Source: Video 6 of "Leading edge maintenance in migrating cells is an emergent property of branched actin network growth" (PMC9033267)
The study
The authors film the front edge of migrating human neutrophil-like HL-60 cells at high speed and compare its shape dynamics with a computer model of branched actin filaments growing against a flexible membrane, to ask how a cell keeps its leading edge in shape.

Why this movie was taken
It is a drug-treatment example. One differentiated HL-60 cell is treated with 100 μM CK-666, an inhibitor of the Arp2/3 complex, which nucleates new actin filaments as branches on existing ones. The cell lies between a fibronectin-coated coverslip and a 1% agarose pad containing the drug and 1 nM fMLP (added to enhance migration); the drug is present from plating, and imaging is about 45 min later, at 37 °C. Single panel, transmitted-light phase contrast, 100× objective, no fluorescent marker; a bright phase halo outlines the cell. The printed clock runs from 0 to 76 s. Scale bar 5 µm. A separate movie shows a cell with DMSO alone.

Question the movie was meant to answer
What do the shape and behaviour of the leading edge look like over time in a cell with Arp2/3 inhibited?

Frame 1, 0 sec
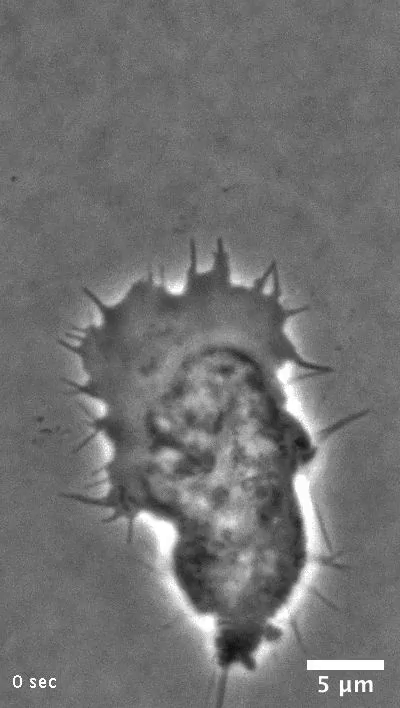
This neutrophil-like cell is still polarized with Arp2/3 inhibited, but its front is spiky rather than smooth. A flat, organelle-free sheet, the lamellipodium, spreads ahead of and along one flank of a thick, granular body that holds the nucleus and granules. The body narrows to a knobby uropod trailing a thin fibre, so the cell is probably travelling sheet-first, though one frame cannot show motion.

In such cells, chemoattractant signalling through Rac and the WAVE complex normally activates Arp2/3 at the front. New filaments branch off old ones at about 70°, and their growing ends push the membrane while myosin II contracts the rear. Branching also spreads filament growth sideways, which could even out bumps along the edge. CK-666 tests that role, but perhaps incompletely: with purified complexes it failed to block branching by those containing ArpC1B (PMC11316031), the isoform prominent in blood cells (PMC5382316).

Here the sheet's margin is broken into points carrying slender protrusions, mostly 1–3 µm long, with the membrane bowed inward between them. These are probably filopodia-like bundles of unbranched filaments, built by formins or Ena/VASP, with membrane tension pulling the gaps concave. Fine fibres beside the rear look more like retraction fibres left at adhesions. The drug has acted for about 45 min, so this is an established state, and the sheet's survival suggests residual branching or Arp2/3-independent assembly. The agarose pad may also help, since confinement restores polarity to Arp2-null HL-60 cells (PMC6805013).

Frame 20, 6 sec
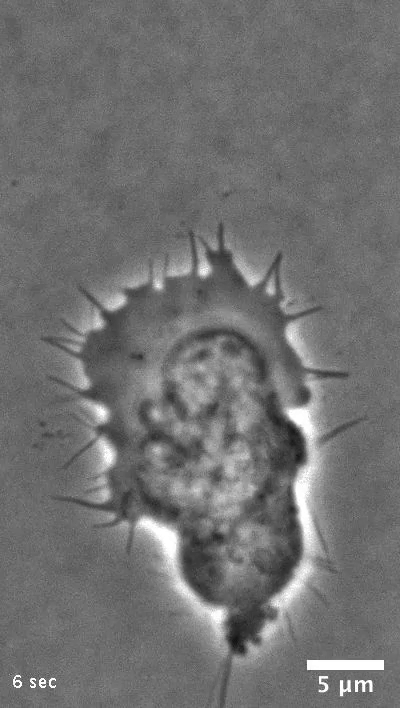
The cell is crawling sheet-first, which confirms the direction guessed earlier: over 6 s the foremost tips, the front of the granular body and the uropod all advance by about 1 µm, or roughly 10 µm/min. Protrusion and rear retraction therefore stay coupled under CK-666. Fine fibres beside the rear hold nearly still as the body moves past, and the trailing fibre pays out behind the uropod, as expected of retraction fibres anchored to fibronectin. Myosin II contraction probably draws the rear forward.

At the margin, several spikes along the flank lengthen by up to about 1 µm, consistent with filaments elongating at their tips. Between the leading spikes, parts of the sheet also advance and one notch fills, while other gaps stay concave. On the opposite flank, a smooth lobe spreads rearward behind a spike. The membrane between spikes can thus still protrude, perhaps through residual branching or formin-driven growth, but the edge does not even out.

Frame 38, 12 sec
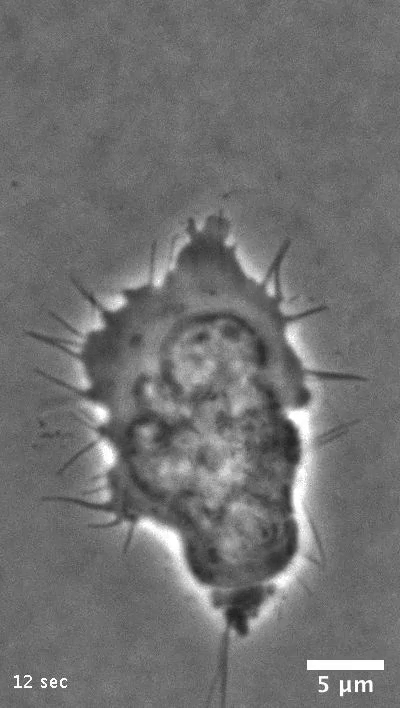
Protrusion is now concentrated at one point of the front. The gap between the two foremost spikes, almost unchanged until 7 s, fills by about 2 µm within roughly 1 s and then by up to 2 µm more over the next 4 s. Their tips gain less than 1 µm, so a broad, webbed cone absorbs most of their length. The jump far outpaces the spikes, so pressurised cytoplasm may have pushed membrane out between two guides. In Arp3-deficient fibroblasts, filopodia likewise serve as tracks for cytoplasm advancing between them (PMC7882613). Residual Arp2/3 activity or filaments splaying from the bundles could supply the slower growth.

This advance does not spread sideways here. Along both flanks the sheet margin hardly moves and its notches remain concave, yet many spikes lengthen by 0.5–1.3 µm from nearly fixed bases, consistent with continued tip assembly. Spike growth and sheet advance are therefore separable, and during these seconds the front becomes more pointed.

The rear keeps pace: the granular body's back and the uropod move forward about 1.3 µm, and the back flattens against the knobby uropod. Actomyosin contraction probably drives this and may help push granular cytoplasm slightly into the broader flank.

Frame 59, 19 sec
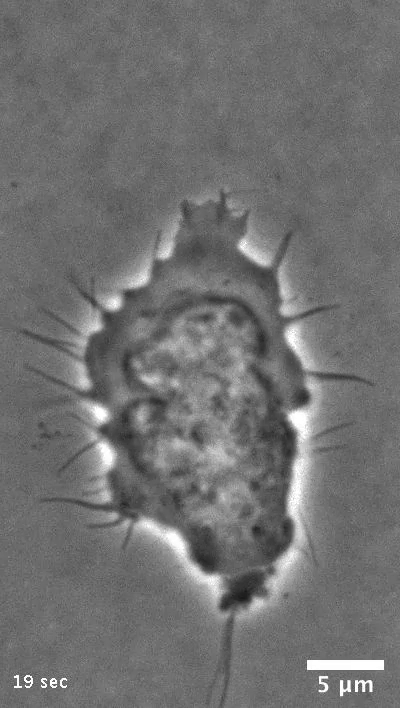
The front is now widening as well as advancing, so the drug-treated cell can spread growth sideways over a few micrometres. The sheet behind the foremost spikes broadens from about 2.5 to 4 µm, and another spiked corner emerges on one side. Tips and webbing both advance roughly 1–1.5 µm, while the adjoining shoulders fill forward. Residual branching or splaying bundles could supply this growth, but the new margin stays scalloped, so spreading does not restore a smooth edge.

Farther back, most flank spikes gain at most about 1 µm from nearly fixed bases, suggesting that tip assembly continues with little sheet advance.

The thick body moves forward about 1 µm and the uropod about 1.5 µm. Its front bulges broadly toward one flank as the rear tapers, consistent with myosin-driven squeezing of granular cytoplasm forward, though this movie cannot distinguish pressure from traction exerted by the front.

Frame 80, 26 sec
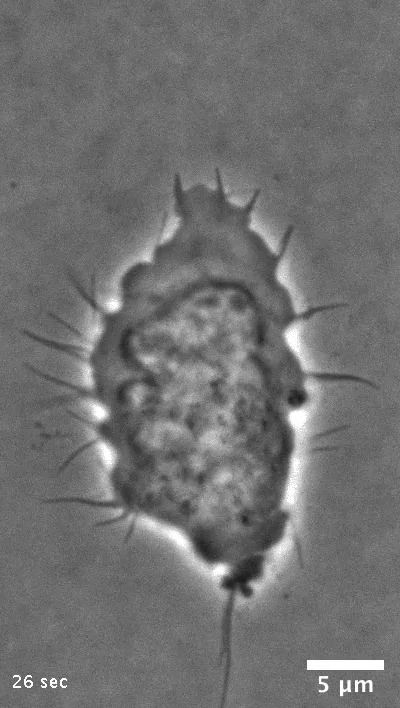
The front spikes now outgrow the sheet they emerge from. The three foremost tips advance about 1.5–2 µm and splay from roughly 4 to 5.5 µm apart, leaving more bare spike exposed. This reverses the earlier phase, when webbing absorbed the spikes, so bundle growth and sheet filling probably alternate in dominance. Yet the membrane between two of these spikes also advances about 1 µm and bulges outward, so it is not simply held concave by tension.

On the broader flank's shoulder, a smooth, rounded lobe swells out by about 1.5 µm within the last second. That shape and speed suggest a pressure-driven, bleb-like bulge, and confined HL-60 cells lacking WAVE, which normally activates Arp2/3, do advance by blebs (PMC6805013). A burst of residual branching could look similar without an actin marker.

Spikes along that flank have largely stopped lengthening, while a few opposite gain up to 0.5 µm. Both ends of the granular body and the uropod advance about 1 µm, so net crawling continues despite the irregular edge.

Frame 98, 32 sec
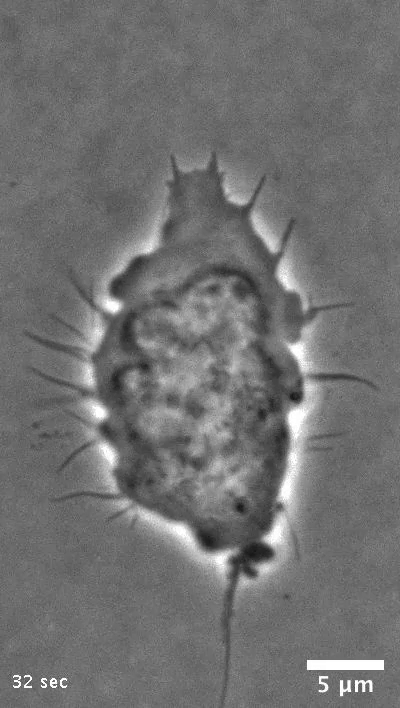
Sheet growth at the front has caught up with the spikes again, but only between two of them. The two foremost tips and the membrane joining them all advance about 1-1.3 µm, building a column about 3 µm wide whose end flattens from convex to slightly concave. The third spike's tip gains about 1 µm while its base hardly advances, leaving a steep step beside the column. Such uneven growth is what weak sideways branching should produce, though the spikes may also locally guide or brace the sheet.

The flanks protrude in fast bursts. The shoulder lobe noted earlier swells outward and rearward mostly in the first 1-2 s, then nearly stalls. On the opposite flank, a similar smooth lobe bursts out on both sides of a spike's base in the last second, covering about 1 µm within 0.7 s, faster than steady sheet growth. This burst-and-stall pattern strengthens the bleb-like reading, but burst actin assembly remains possible.

The flap beside the uropod shrinks toward the body as the rear advances about 1 µm, consistent with continued actomyosin-driven retraction.

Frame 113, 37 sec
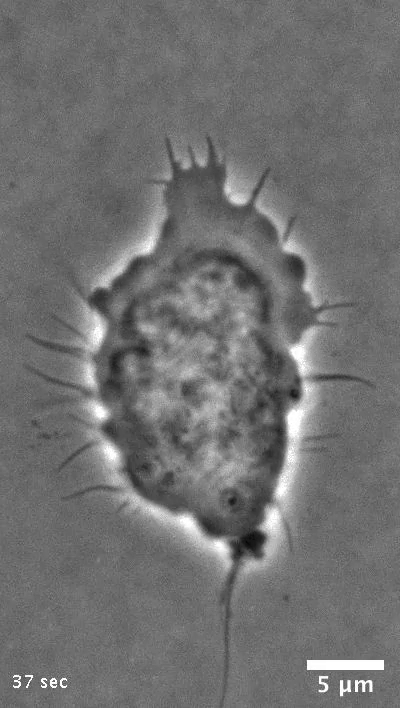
The foremost spikes again outgrow the sheet: both tips advance about 1 µm while the membrane between them gains roughly 0.3 µm, so more bare spike is exposed. A third, shorter spike emerges between them from about 34 s, and a small one projects from the column's side. Filament bundles are therefore still being initiated at the front, probably by formins or Ena/VASP, rather than only lengthening.

The flanks fill in by local bursts. At about 34-35 s a smooth lobe swells out behind a flank spike, and the sheet then surrounds more of that spike's base, although its tip barely moves. In the final second, the opposite shoulder lobe, which had nearly stalled, surges outward and rearward to close its notch. Its restart still fits pressure-driven blebbing, but repeated bursts of residual branching remain possible.

The granular body's front advances about 1.3 µm and its back about 0.8 µm, so crawling continues. Most spikes farther back hardly change.

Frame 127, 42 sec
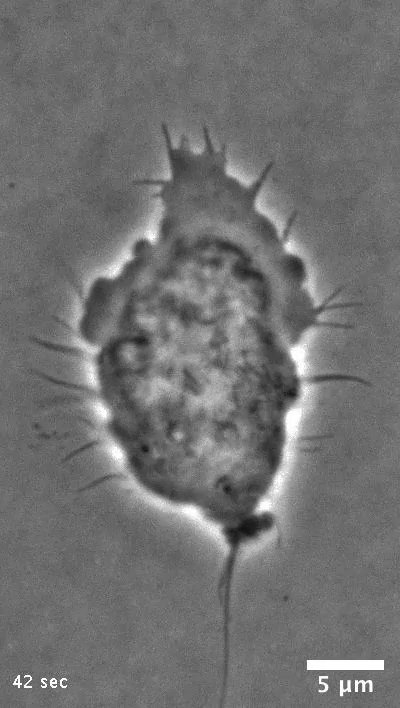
The front now levels itself locally: the notch between the leading column and its neighbouring spike, static for seconds, fills by about 1.5 µm within roughly 1 s at 40–41 s, turning the steep step into a slope. Sideways filling under CK-666 is therefore infrequent but abrupt here. Its speed resembles that of the flank lobes, so cytoplasmic pressure may push the membrane across the gap, although a burst of residual branching could look the same. The two foremost tips and the membrane between them all advance about 0.7-1 µm, leaving the spike that arose between them as a stub.

On one flank, a smooth lobe sweeps 2-2.5 µm rearward, fast until about 40 s and then slower. A smaller round bulge appears ahead of it in the last second. Both fit blebbing, though burst actin assembly remains possible. On the other flank, a clustered spike base now bears three clear spikes instead of two, so bundles still form or split.

The body and uropod advance about 1 µm. Some fibres near the rear are pulled in by up to 1 µm, so they are probably releasing from fibronectin rather than all staying anchored.

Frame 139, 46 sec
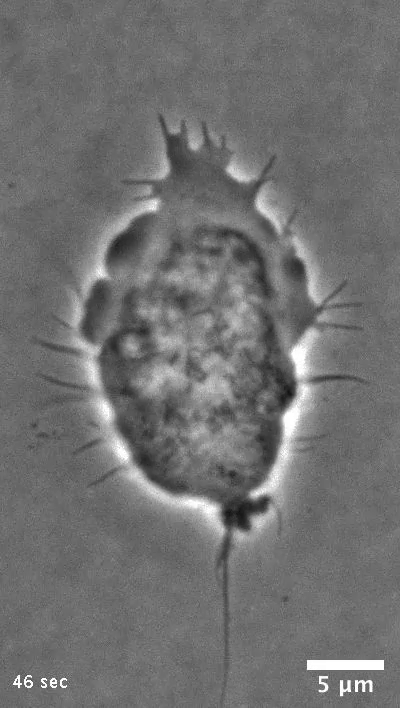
The left-over stub at the front has resumed growing. It gains about 1 µm while its two taller neighbours gain roughly 0.3-0.6 µm, and the membrane between them barely moves. The front is again in its spike-led phase, now with a comb of bundles. A flank spike just behind also lengthens by about 0.7 µm, so bundle growth, probably by formins or Ena/VASP, continues without matching sheet growth.

The largest protrusion is the small bulge that appeared last on the shoulder. It rounds up within about 1.5 s, then spreads forward along the flank toward a spike base and nearly stalls, reaching about 4 µm long and 2 µm out from the old edge. Its smooth, phase-dark form suggests thick cytoplasm forced out by pressure, which favours blebbing over a sheet of branched actin, though only an actin marker could settle it.

The body and uropod advance about 0.5-0.7 µm, and some rear fibres are drawn in, so contraction and crawling persist.

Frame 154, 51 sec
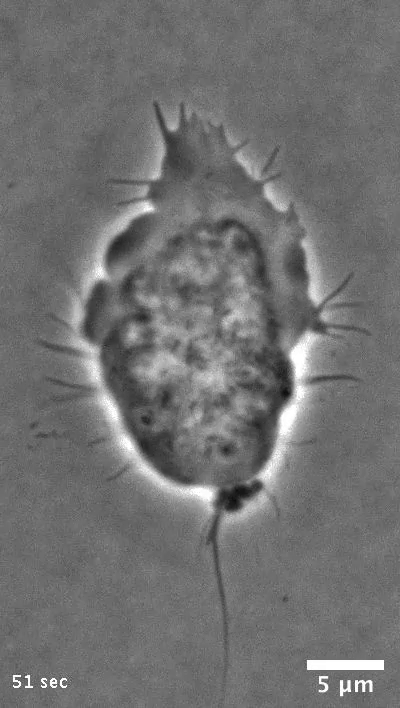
The sheet at the front catches up again, this time across several bundles at once. From about 47 to 51 s, the membrane in the comb advances about 2 µm, burying most of the shorter spikes, while the two tallest tips gain only about 0.8-1.2 µm. On the adjoining flank two notches meanwhile fill in jumps of about 1 µm, the farther one near 47–48 s and the nearer at 49–50 s, engulfing much of a spike. Filling is therefore scattered rather than a wave spreading from the tip. The front becomes a broader, tapering cone with a serrated edge, so notches can fill under CK-666 but roughness remains. Residual branching or splaying bundles could supply the steadier comb growth; the flank jumps may be pressure-driven.

Spikes on the opposite side lengthen by about 1 µm with little sheet advance, so bundle growth stays separable. The large flank lobes barely move, consistent with stalled blebs.

The rear and uropod advance about 1 µm, the body's front about 0.5 µm, and several rear fibres shorten or draw in, suggesting release and contraction. A dark granule near the rear moves forward about 1.5 µm, slightly more than the rear itself, so cytoplasm probably flows forward.

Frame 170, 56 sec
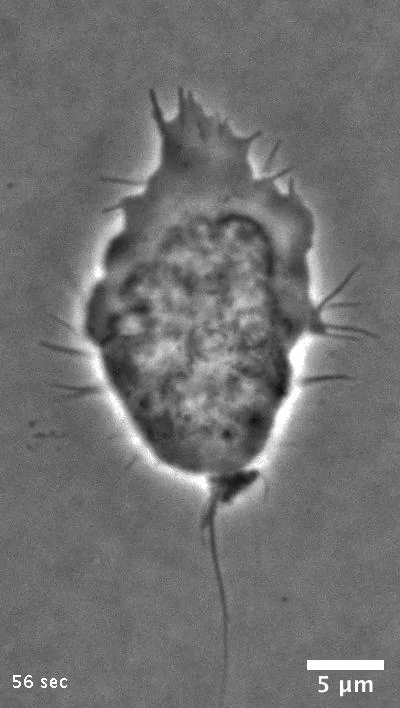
The cell is now spreading sheet along both flanks, well behind its front. On the flank with the large stalled lobes, pale sheet spreads outward by about 1.5 µm around the bases of two spikes, mostly in abrupt steps near 51, 53 and 55 s. It takes over the foremost lobe's dark area while the lobe's outer edge stays put. That bulge probably flattens into lamellipodium, by residual branching or actin regrowth under a blebbed membrane; thinning cytoplasm alone could look similar. The steps suggest membrane breaking past one spike base after another. The opposite shoulder also fills by about 1 µm and pales.

At the front, tall tips advance 0.8–1 µm and the membrane between them slightly less, so neither mode clearly dominates. A spiked corner grows outward by nearly 1 µm, deepening the notch behind it. Filling therefore still fails to even out the edge.

The rear and uropod advance about 0.7 µm and two granules about 1 µm, which supports forward cytoplasmic flow. Several rear fibres shorten, while flank spikes farther forward lengthen by 0.5–0.8 µm.

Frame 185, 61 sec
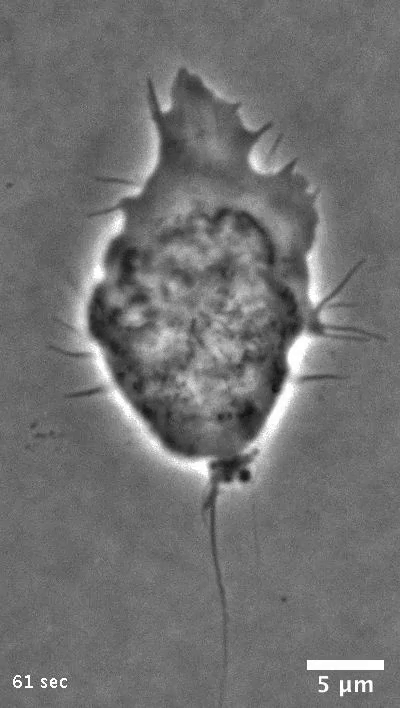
The sheet now overtakes the bundles at the very tip. Membrane around the two adjacent leading spikes advances about 1.5–2 µm while the apex gains about 1.2 µm, burying them in a blunt, dark-tipped point. The neighbouring spike gains only about 0.7 µm and stays bare beyond a deep notch. Filling is thus confined to one stretch of edge here, as expected if residual branching, or filaments splaying from bundles, spreads poorly sideways. Behind the front, a corner spike grows outward about 1 µm and its hollow stays concave, while the adjoining shoulder advances slightly with new small serrations.

The rear advances about 1.1 µm but the front of the granular body less than 0.5 µm; meanwhile, dark granular cytoplasm pushes into one flank beside the clustered spikes. This suggests myosin-driven squeezing sideways as well as forward. Within about 2 s, the uropod's flap breaks into knobs, one rounding into a bead, probably membrane collapsing as it detaches from fibronectin. Fibres on one rear flank are drawn in by 0.5–0.8 µm, consistent with release.

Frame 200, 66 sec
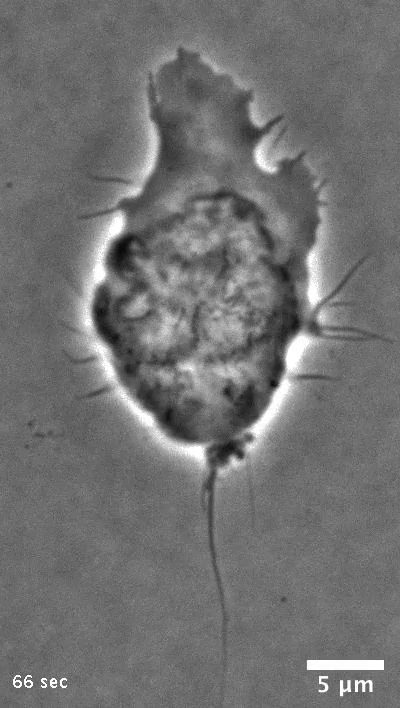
The sheet at the front now fills sideways as well as forward, making a broad, blunt column with a serrated edge. The notch beside the neighbouring spike, nearly static at first, fills by over 2 µm within about 1 s near 63.5 s and then more slowly. Meanwhile the spike's tip gains only about 0.3 µm and the apex advances about 1.3 µm. The abrupt closure again suggests membrane pushed or pulled across a gap, perhaps by cytoplasmic pressure, rather than steady filament growth alone. The deep hollow behind the corner spike stays concave, so filling still misses neighbouring stretches. Spikes farther back on both flanks lengthen by about 0.5 µm.

The granular body's front catches up, advancing about 1.2 µm against 0.9 µm for its back. Granules near the rear move forward about 1.5 µm, and dark cytoplasm packs into one front shoulder, consistent with myosin-driven flow. Rounded pale domains with dark borders sharpen mid-body, possibly nuclear lobes being rearranged.

The uropod's bead shrinks into the other knobs from about 64 s. Rear fibres are drawn in by 0.7–0.9 µm, consistent with continued release.

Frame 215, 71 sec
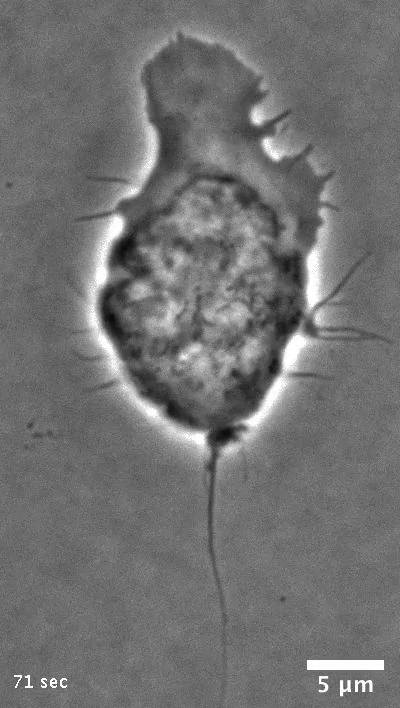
The sheet at the front now fills sideways on both sides, giving a broad dome. The apex advances about 1 µm while each side spreads outward by about 1 µm, and the membrane progressively engulfs the long spike on the smoother flank. That side is nearly even, but the other stays serrated. The deep hollow there also fills by about 0.5–1 µm. The sides move fairly steadily at about 0.2 µm/s, unlike the earlier abrupt fillings, which suits filament assembly, probably through residual branching or splaying bundles. Spikes on the adjoining shoulder lengthen by 0.5–1 µm, so bundle growth continues alongside it.

Both ends of the granular body and the uropod advance about 0.9–1 µm. The uropod's knobs compact, and a thin fibre beside the main trailing fibre shortens by about 3 µm, fastest in the first 2 s, as expected after release from fibronectin. The dark borders in mid-body break up by 70–71 s; nuclear lobes may be shifting or leaving focus.

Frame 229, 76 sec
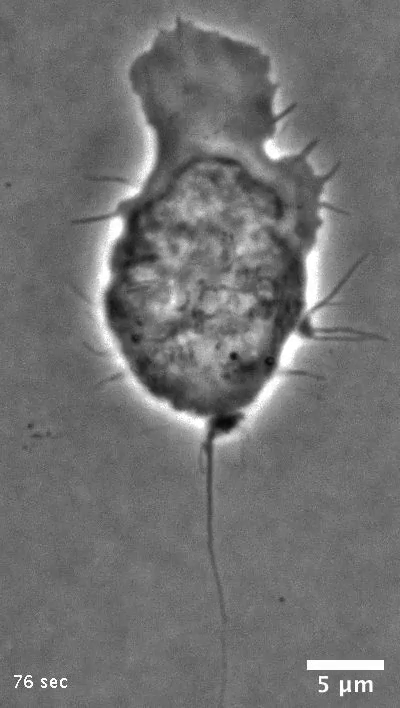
The front keeps spreading sideways as it advances, the strongest levelling so far: the apex gains about 0.9 µm while the column widens from about 7 to 9 µm. Sheet fills the notch ahead of the corner spike by over 1 µm and engulfs its base, and the deep hollow behind shrinks to a small pocket. Residual branching or splaying bundles probably supply this fairly gradual spread. The margin stays serrated, a short spike persists at the apex, and bare spikes still line the shoulder. Over this movie, then, the CK-666-treated edge can protrude but smooths itself patchily, by occasional abrupt filling of notches and by slower spreading.

The granular body's front advances about 1.1 µm and its back about 0.9 µm, while rear flank fibres draw in by up to 0.8 µm, consistent with ongoing contraction and release. Small dark round bodies sharpen near the rear from 72–73 s, probably granules or lipid droplets entering the focal plane rather than forming; the clearest is carried forward about 1 µm with the cell.

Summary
In a chemotactic neutrophil, Arp2/3 normally builds a branched actin network that pushes the front, while myosin II retracts the rear. With Arp2/3 inhibited for about 45 min, this cell still crawls: front and uropod each advance roughly 14 µm in 76 s, about 11 µm/min. At 0 s a broad sheet already carries slender spikes, probably unbranched bundles built by formins or Ena/VASP. By 26 s granular cytoplasm has moved into the broad flank, and the foremost sheet is a 4–5 µm column tipped with splayed spikes. Spike growth and sheet filling take turns leading: spikes outgrow the sheet at 20–26, 32–37 and 42–46 s, and filling dominates at 7–12, 47–51 and 56–61 s. Several notches stay open for seconds, then close by 1.5–2.5 µm within about 1 s (8, 40 and 63.5 s). Smooth lobes burst from the flanks between about 26 and 45 s; one partly flattens into sheet by 56 s. From 61 to 76 s the front widens to about 9 µm, engulfing several spikes. The rear keeps pace throughout, drawing out a long trailing fibre.

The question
With Arp2/3 inhibited, the leading edge still protrudes but stays irregular, with spikes, concave notches and serrations that change place without disappearing (0, 26, 42 and 61 s). Growth is patchy: neighbouring stretches a few micrometres apart advance at different times. Smoothing is intermittent rather than absent: by 76 s the front is a broad, blunt column with fine serrations and few spikes, while one shoulder remains spiky. The study's DMSO cell, filmed for 37 s, instead keeps a broad, convex, nearly smooth lamellipodium without long front spikes and moves at about 19–20 µm/min. The movie thus answers the descriptive question clearly for this cell, and the contrast fits the idea that branching spreads growth sideways. It cannot prove why, with one cell per condition, no actin marker and no measure of residual Arp2/3 activity.

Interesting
1. Several flank spikes stay nearly fixed over the coverslip while the body passes them (26–76 s), so protrusive spikes may become retraction fibres. The fixed positions are clear; adhesion is likely. Imaging labelled integrin or talin, or lowering fibronectin density, would test it.

2. Smooth flank lobes swell within 1–2 s, stall, and in one case seem to become sheet (26–56 s). This could be blebbing: reduced Arp3 causes blebbing in T cells (PMC7028084), Arp2/3 inhibition weakens membrane–cortex attachment in epithelial cells (PMC4072770), and confined HL-60 cells lacking WAVE move by myosin-dependent blebs (PMC6805013). I am moderately sure, as burst actin assembly could look similar. Imaging membrane and F-actin together, with and without blebbistatin, would separate them.

3. The front fills notches at two speeds: jumps of about 2 µm/s, as fast as the lobes, and steady spreading at about 0.2 µm/s after 66 s. Jumps might be cytoplasm pushed between spikes, as happens between filopodia of Arp3-deficient fibroblasts (PMC7882613), and steady spreading residual branching, since CK-666 spares ArpC1B-containing complexes in vitro (PMC11316031). The speeds are measured; the causes are guesses. Labelling Arp2/3, VASP and formins, and repeating with CK-869, the inactive analogue CK-689 or Arp2/3-depleted cells, would show what builds the sheet.

